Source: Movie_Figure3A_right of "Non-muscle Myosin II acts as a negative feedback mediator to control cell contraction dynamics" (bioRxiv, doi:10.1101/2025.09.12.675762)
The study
The authors use simulations, constitutively active constructs and light-controlled recruitment of ROCK1 to study how feedback in the Rho/GEF-H1/Myosin II signal network controls cell contraction dynamics in adherent human U2OS cells.

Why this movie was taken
It shows a representative live U2OS cell with long-term expression of constitutively active ROCK1 (CA-ROCK1, truncated at its C-terminus), a kinase that activates Myosin II independently of Rho. A companion movie shows a control cell expressing mCherry alone. Left panel: mCherry-CA-ROCK1. Right panel: mCitrine-tagged non-muscle Myosin heavy chain IIa. Both are greyscale and show the same field by TIRF microscopy, which images the attached cell surface and the region close to it. Imaging started 42 h after plating on collagen-coated glass. Frames are 8 s apart (7.5 per min); the printed clock runs from 00:00 to 29:52 min:sec. Scale bar 10 µm.

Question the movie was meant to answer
How is Myosin IIa organised in a cell expressing CA-ROCK1, and how, if at all, does this change over time?

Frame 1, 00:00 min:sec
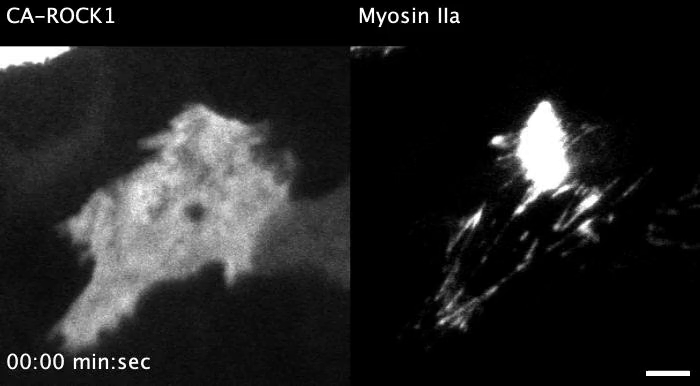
Non-muscle Myosin IIa powers contraction in this adherent U2OS cell by assembling into bipolar filaments that slide actin and pull on collagen through adhesions. Normally, active Rho opens the autoinhibited kinase ROCK, which phosphorylates myosin light chain and restrains its phosphatase. GEF-H1 activates Rho, so the network's feedback can switch contraction on and off locally. CA-ROCK1 lacks the C-terminal region that keeps the kinase inactive without Rho, so it should drive myosin continuously. The movie asks how Myosin IIa is organised, and whether its organisation still changes, when this step no longer needs Rho.

The cell is still attached and spread, with ragged, pointed margins and a tapering extension that probably remain anchored while the edge between them is pulled in. CA-ROCK1 fills this footprint fairly evenly, yet Myosin IIa is very uneven: most of its signal lies in one dense mass near one end, while sparse, roughly aligned bundles, probably stress fibres, run through the rest of the cell and into the extension. Kinase abundance therefore does not by itself set where myosin gathers. The mass probably reflects sustained contraction drawing actomyosin together during long-term expression, but one frame cannot show how it formed, and its saturated signal hides any internal structure.

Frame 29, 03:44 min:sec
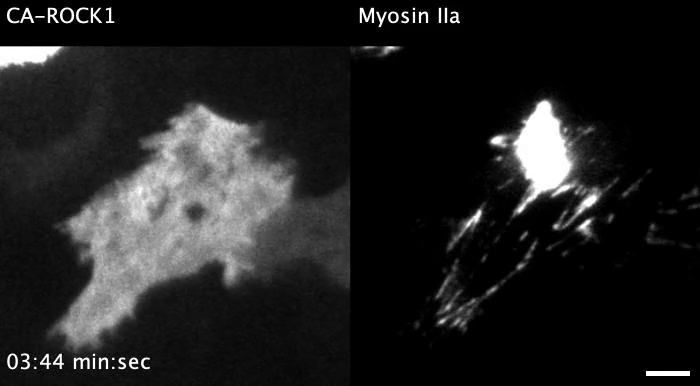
Myosin IIa holds a nearly fixed arrangement over these almost four minutes: the dense mass keeps its place and outline, and the same bundles still run through the cell body and into the extension, with only slight shifts. No new myosin foci visibly assemble and dissolve elsewhere. In other work, Rho-driven contraction pulses in U2OS cells rise and fall within minutes, so this interval should have caught some. Their absence is consistent with CA-ROCK1 keeping myosin persistently active instead of letting feedback switch it on and off, although changes within the saturated mass would be missed.

The cell is not completely static. Its margin beside the small pointed process gradually draws inward by a micrometre or two while the process stays put, probably because tension pulls the edge back between remaining adhesions. The extension and the other main anchor points hold, so adhesion seems largely to balance contraction.

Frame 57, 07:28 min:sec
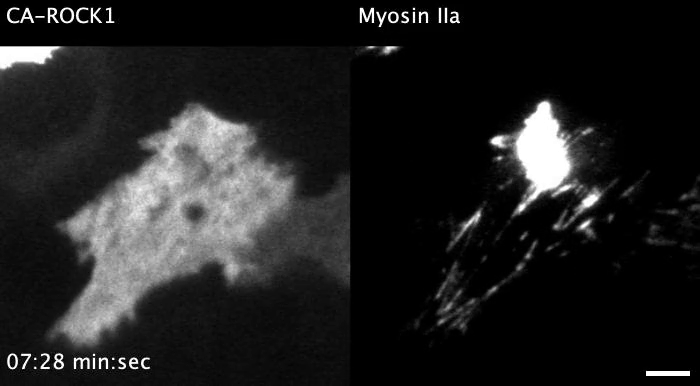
Myosin IIa in this cell remains locked in the same arrangement, now for more than seven minutes. The dense mass stays in place, and individual bundles in the body and extension can still be recognised. Its outline becomes slightly narrower and more ragged near the cell's end, and some bundles look fainter. This could be slow compaction and filament turnover, but bleaching or a small focus change could also shrink a saturated outline. No contraction pulse appears, which strengthens the case that persistent ROCK1 activity holds myosin in a sustained, not pulsing, state.

Most of the cell's footprint barely changes, so its adhesions still seem to resist the tension. Beside the small process, whose tip shortens slightly, the CA-ROCK1-rich edge recedes by another micrometre or two and a dimmer sheet is left around its base. That sheet also edges outward by about a micrometre. It may be this cell's own membrane thinning or lifting, or a lamella from the adjoining neighbour, and the signal cannot say which. The neighbour, with less CA-ROCK1 signal, is starting to change: its few myosin streaks persist, but a faint haze of new myosin appears between them near the end of this interval.

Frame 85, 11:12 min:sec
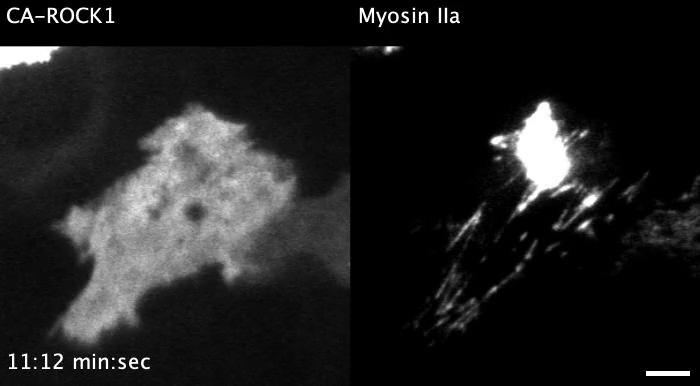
Myosin IIa in the bright CA-ROCK1 cell remains in its sustained state: the dense mass keeps its position and outline, and the main bundles persist without any pulse of assembly and loss. The neighbour, with less CA-ROCK1 signal, behaves differently. Its few myosin streaks are overtaken by a broader, fine-textured patch that builds steadily through the interval, roughly tripling the myosin signal there. Its CA-ROCK1 signal shows no matching rise, so the patch probably reflects local myosin assembly more than closer contact with the glass. The neighbour's free margin below the patch recedes by about a micrometre, as pulling by the new myosin might produce. This could be the start of a contraction pulse where Rho feedback still matters, but only a later fall in signal would support that.

The bright cell is slowly losing ground at one margin. Beside the pointed corner opposite the neighbour, the edge thins and recedes slightly while the corner itself spreads a little and so stands out as a knob. Adhesion probably holds the corner while steady tension pulls in the less anchored edge, without visible new myosin recruitment there.

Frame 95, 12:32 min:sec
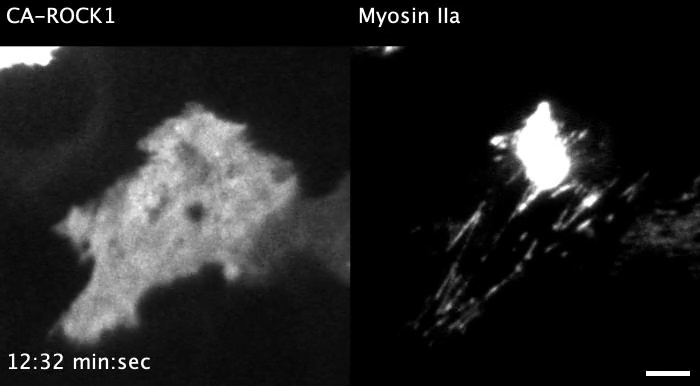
The bright CA-ROCK1 cell still holds its actomyosin in the sustained state. Over these 80 seconds its dense Myosin IIa mass and individual bundles stay in place, and no pulse appears. Its footprint is also nearly unchanged, so adhesions continue to bear the tension, including at the knobbed corner, which neither detaches nor retracts noticeably.

The neighbour's myosin is still reorganising, and still increasing. The patch becomes narrower and more streaked: its diffuse fringes fade, while its core gains enough signal that the total rises by about a tenth. Its CA-ROCK1 signal stays level, so a change in contact with the glass is an unlikely cause. Filaments are probably being drawn from the fringes into the core, or added there, which would begin to bundle them. The neighbour's free margin meanwhile recedes by roughly half a micrometre, so part of the narrowing is the cell itself drawing in. The net rise gives no sign that a contraction pulse has peaked, and nothing here establishes that Rho feedback drives the assembly.

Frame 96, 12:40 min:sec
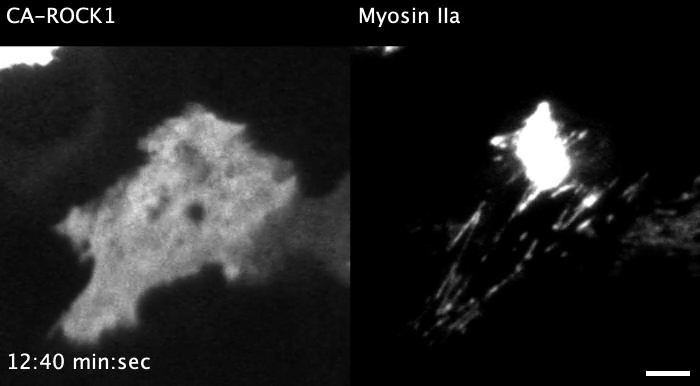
The bright cell's actomyosin does not visibly reorganise in these eight seconds: the dense Myosin IIa mass, the individual bundles and the knobbed corner all stay in place. This is too short for a contraction pulse lasting minutes, so it adds little to the case for sustained activity. It does show that the bundles and their anchorage are stable from one frame to the next, with no sudden slip or adhesion failure. CA-ROCK1 looks slightly dimmer across the whole footprint, but the outline and the dark gaps within it are unchanged, so a small illumination or focus fluctuation is more likely than kinase leaving the attached surface.

The neighbour's streaked myosin band also persists without measurable gain or loss. Whether its filaments are being added or gathered from nearby remains open.

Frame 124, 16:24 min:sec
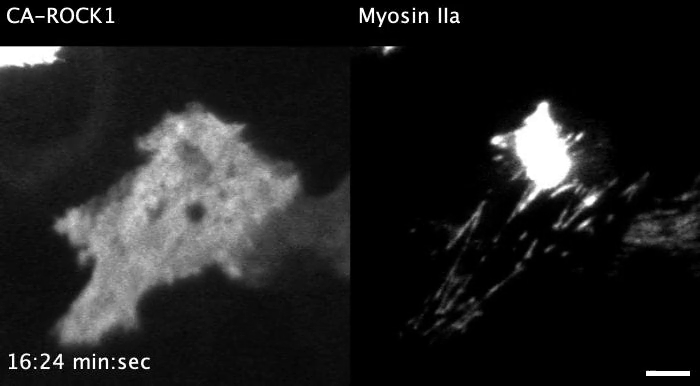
Myosin IIa in the bright CA-ROCK1 cell stays in its sustained arrangement through 16 minutes. The dense mass keeps its place, and the same bundles, some a little fainter or thinner, still run into the extension. Such small changes could reflect filament turnover or bleaching, and no cycle of assembly and loss appears. The anchored tips hold too. Beside the knobbed corner, the CA-ROCK1-rich margin still creeps inward, by about a micrometre, leaving a widening dim fringe whose outer boundary hardly moves. Membrane there is probably thinning or lifting from the glass. The knob itself does the opposite, spreading outward by about a micrometre, so this cell can still extend locally under steady kinase activity.

The neighbour's myosin keeps accumulating. Its streaked band becomes brighter and more compact, with a sharper boundary facing the bright cell, while its CA-ROCK1 signal shows no comparable rise. Its free margin recedes by about another micrometre alongside. Filaments are probably being added and gathered into a lasting contractile array that pulls this margin in, although the movie does not report force. A pulse lasting only a few minutes would already have begun to fall.

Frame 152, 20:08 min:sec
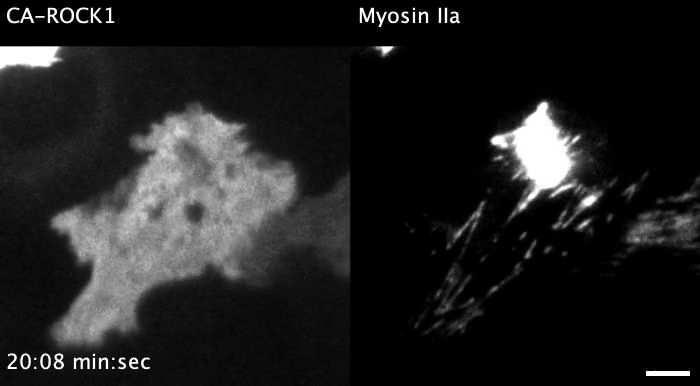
Myosin IIa in the bright CA-ROCK1 cell stays in its sustained arrangement past 20 minutes, with no pulse of assembly and loss. The dense mass and most individual bundles persist, but its border is remodelling: the spot on the side away from the neighbour gradually brightens and becomes a short arm continuous with the mass, while fine spikes stand out around the rim. CA-ROCK1 does not visibly concentrate there, so filaments are probably being added or drawn in locally under steady kinase activity. Slow remodelling within a stable array fits persistent activation better than a frozen cytoskeleton.

The footprint is being redistributed at the formerly knobbed corner. The corner gains close contact and broadens, probably by local spreading, while the CA-ROCK1-rich margin beside it recedes by up to about three micrometres and the dim fringe widens in its place. Adhesion thus strengthens or extends at the corner even as the adjoining stretch lets go.

The neighbour's myosin patch resolves further into parallel streaks and brightens by about a fifth without a matching CA-ROCK1 rise. This supports consolidation into a lasting bundled array; the fall expected of a transient pulse has not appeared.

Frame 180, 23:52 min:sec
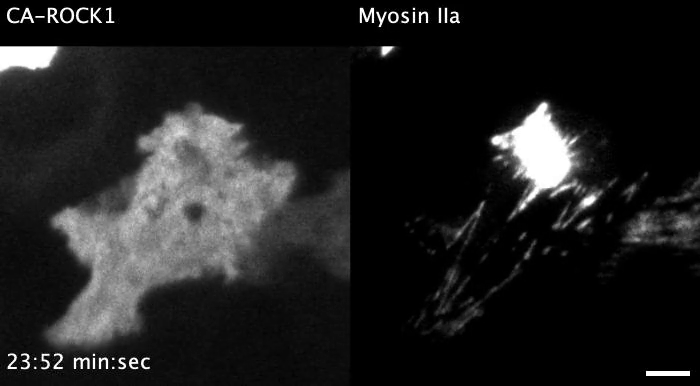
The bright cell's Myosin IIa stays in its sustained arrangement, but the cell slowly loses close contact along several margins. The CA-ROCK1-rich edges beside the lobe nearest the neighbour and beside the formerly knobbed corner draw in by up to about a micrometre, with a slighter loss along the neighbour, while the tips between them hold. The small process near the neighbour consequently stands out more as a narrow knob. Dim fringes remain where some edges recede, so membrane there is probably thinning or lifting from the glass rather than being withdrawn completely. The retreat is gradual and continues the earlier trend, which fits steady tension pulling in weakly anchored stretches.

New myosin now appears at the broadened corner, as small puncta near its tip and a faint patch toward its base. CA-ROCK1 signal there is nearly unchanged, so closer contact alone is unlikely to explain it; filaments are probably assembling or moving into the spread, anchored corner. The dense mass, its side arm and rim spikes persist, as do most bundles; some in the extension look slightly fainter, perhaps from turnover or bleaching. The neighbour's streaked array stops brightening but does not collapse, so it looks more like a lasting array than a short pulse.

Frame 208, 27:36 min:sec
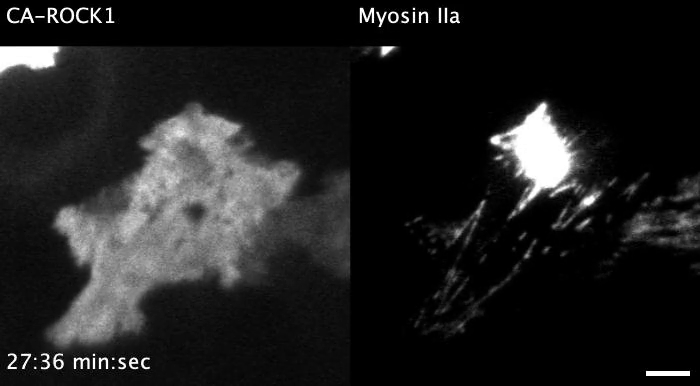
Myosin IIa in the bright CA-ROCK1 cell remains sustained past 27 minutes, with the same bundles and no pulse, while parts of its border keep remodelling. The side arm thins as a dark gap opens between a sharp upper strand running into the mass and a row of brighter beads below it. Filaments there are probably being aligned under tension, although the saturated interior hides most of the mass.

At the broadened corner, myosin goes on increasing by about half, as puncta near the tip and a patch reaching back toward the nearest bundle, without a matching CA-ROCK1 rise. The cell is therefore slowly building contractile structure at a remaining anchor. Beside it, close contact has almost stopped receding, and the dim fringe persists with a steady outer boundary, so a thinned or lifted sheet probably still spans the anchored points.

The neighbour redistributes its myosin. The established array separates into more distinct bundles with darker gaps and loses about an eighth of its signal, while a second patch grows at its opposite margin, which is advancing into the gap between the cells. Myosin there rises more than the area of contact, so spreading alone does not account for it. Filaments may be turning over or shifting between regions; the first array has not collapsed as a completed pulse would require.

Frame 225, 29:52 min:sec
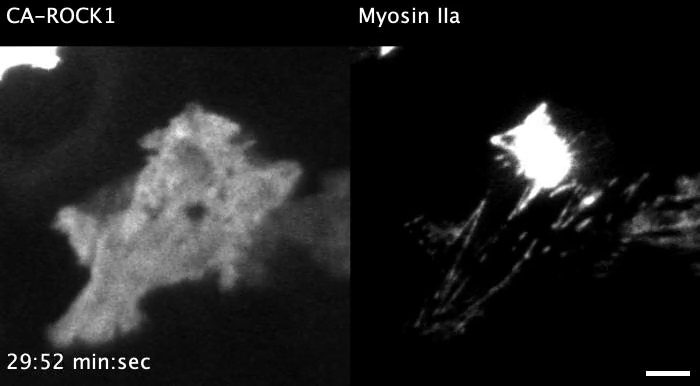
Myosin IIa in the bright CA-ROCK1 cell ends the movie in essentially the arrangement it started with: one dense mass and sparse bundles running into the extension. The extension's bundles now show less than half their starting signal, although CA-ROCK1 there has hardly fallen; turnover and bleaching cannot be told apart. Two places have been rebuilt. The mass's side arm is split into two thin strands that converge on the anchored-looking spot, with a dark gap between them, probably as tension sorts filaments into separate bundles. The broadened corner keeps the myosin it has gained, and the dim fringe beside it is only slightly larger.

The neighbour's first array persists as separate bundles. Its second patch, on the margin advancing toward the gap between the cells, brightens further by about half, so this cell is still assembling myosin in a new place.

Over almost 30 minutes, no myosin pulse completed a visible cycle in the bright cell, whereas in the companion control cell local myosin repeatedly rises and falls, typically within two to three minutes. This supports persistent ROCK1 activity replacing pulses with sustained, slowly remodelling contraction, but one cell of each kind cannot prove it, and saturation hides dynamics inside the mass.

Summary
Myosin IIa filaments slide actin and pull on collagen through adhesions. Rho-activated ROCK normally drives this, while CA-ROCK1 should drive it without Rho. In the bright CA-ROCK1 cell, myosin was already concentrated in one dense mass at 00:00, with sparse bundles running into the extension, although the kinase was spread fairly evenly. That arrangement lasted to 29:52 without a visible pulse, while the extension's bundles gradually lost about half their signal. The mass's border remodelled, gaining a side arm by 20:08 that split into two strands by the end. Close contact retreated between anchored tips, mainly beside the knobbed corner, while the corner itself spread and, from about 20 minutes, gained myosin. The neighbour, with less CA-ROCK1 signal, built a fine myosin patch from about 7 minutes that became lasting bundles as its nearby free margin receded by about 6 µm; a second patch grew on its advancing opposite margin after about 20 minutes. Steady tension against holding adhesions probably explains much of the bright cell's slow change.

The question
Myosin IIa in the CA-ROCK1 cell is organised as one persistent dense mass plus aligned bundles. It changes by slow remodelling, without repeated cycles of assembly and loss. Comparing 00:00, 12:40 and 29:52 shows the same mass and main bundles; 23:52 and 29:52 show the remodelled side arm and the new myosin at the corner. In the companion control cell, local myosin pulses lasting typically two to three minutes recur, and no comparable pulse occurs in the bright cell's visible bundles. The movie answers the descriptive question clearly for those bundles, but only partly overall. Saturation hides the mass's interior, its formation predates imaging, and one cell of each kind cannot show that CA-ROCK1 caused this organisation or suppressed pulses.

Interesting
1. The neighbour's myosin goes from sparse (00:00) to a patch (11:12) to bundles (23:52) without a matching CA-ROCK1 rise, while its free margin recedes. Lower kinase activity may leave assembly adjustable, or pulling by the bright cell may trigger it. The change is clear; its cause is uncertain. Testing: compare cells across expression levels with a Rho sensor, and sever contacts by laser.

2. Myosin appears at the corner after it spreads and as nearby close contact is lost, rising about fivefold while CA-ROCK1 there rises by only about a quarter. Tension or local Rho activity may recruit filaments to a remaining anchor. In other U2OS work, placing CA-ROCK1 at the membrane did not by itself recruit myosin, although its expression made cells contract globally (PMC13646499), so kinase position need not set myosin position. I am confident of the recruitment, but not of its cause. Testing: image Rho activity, paxillin and Myosin IIa together.

3. A CA-ROCK1-poor area overlaps the dense mass and becomes more distinct over the first 20 minutes, then persists. Packed actomyosin may exclude kinase, or the membrane may lift there. My confidence is low to moderate. Testing: use a membrane marker, inert mCherry and unsaturated confocal stacks.

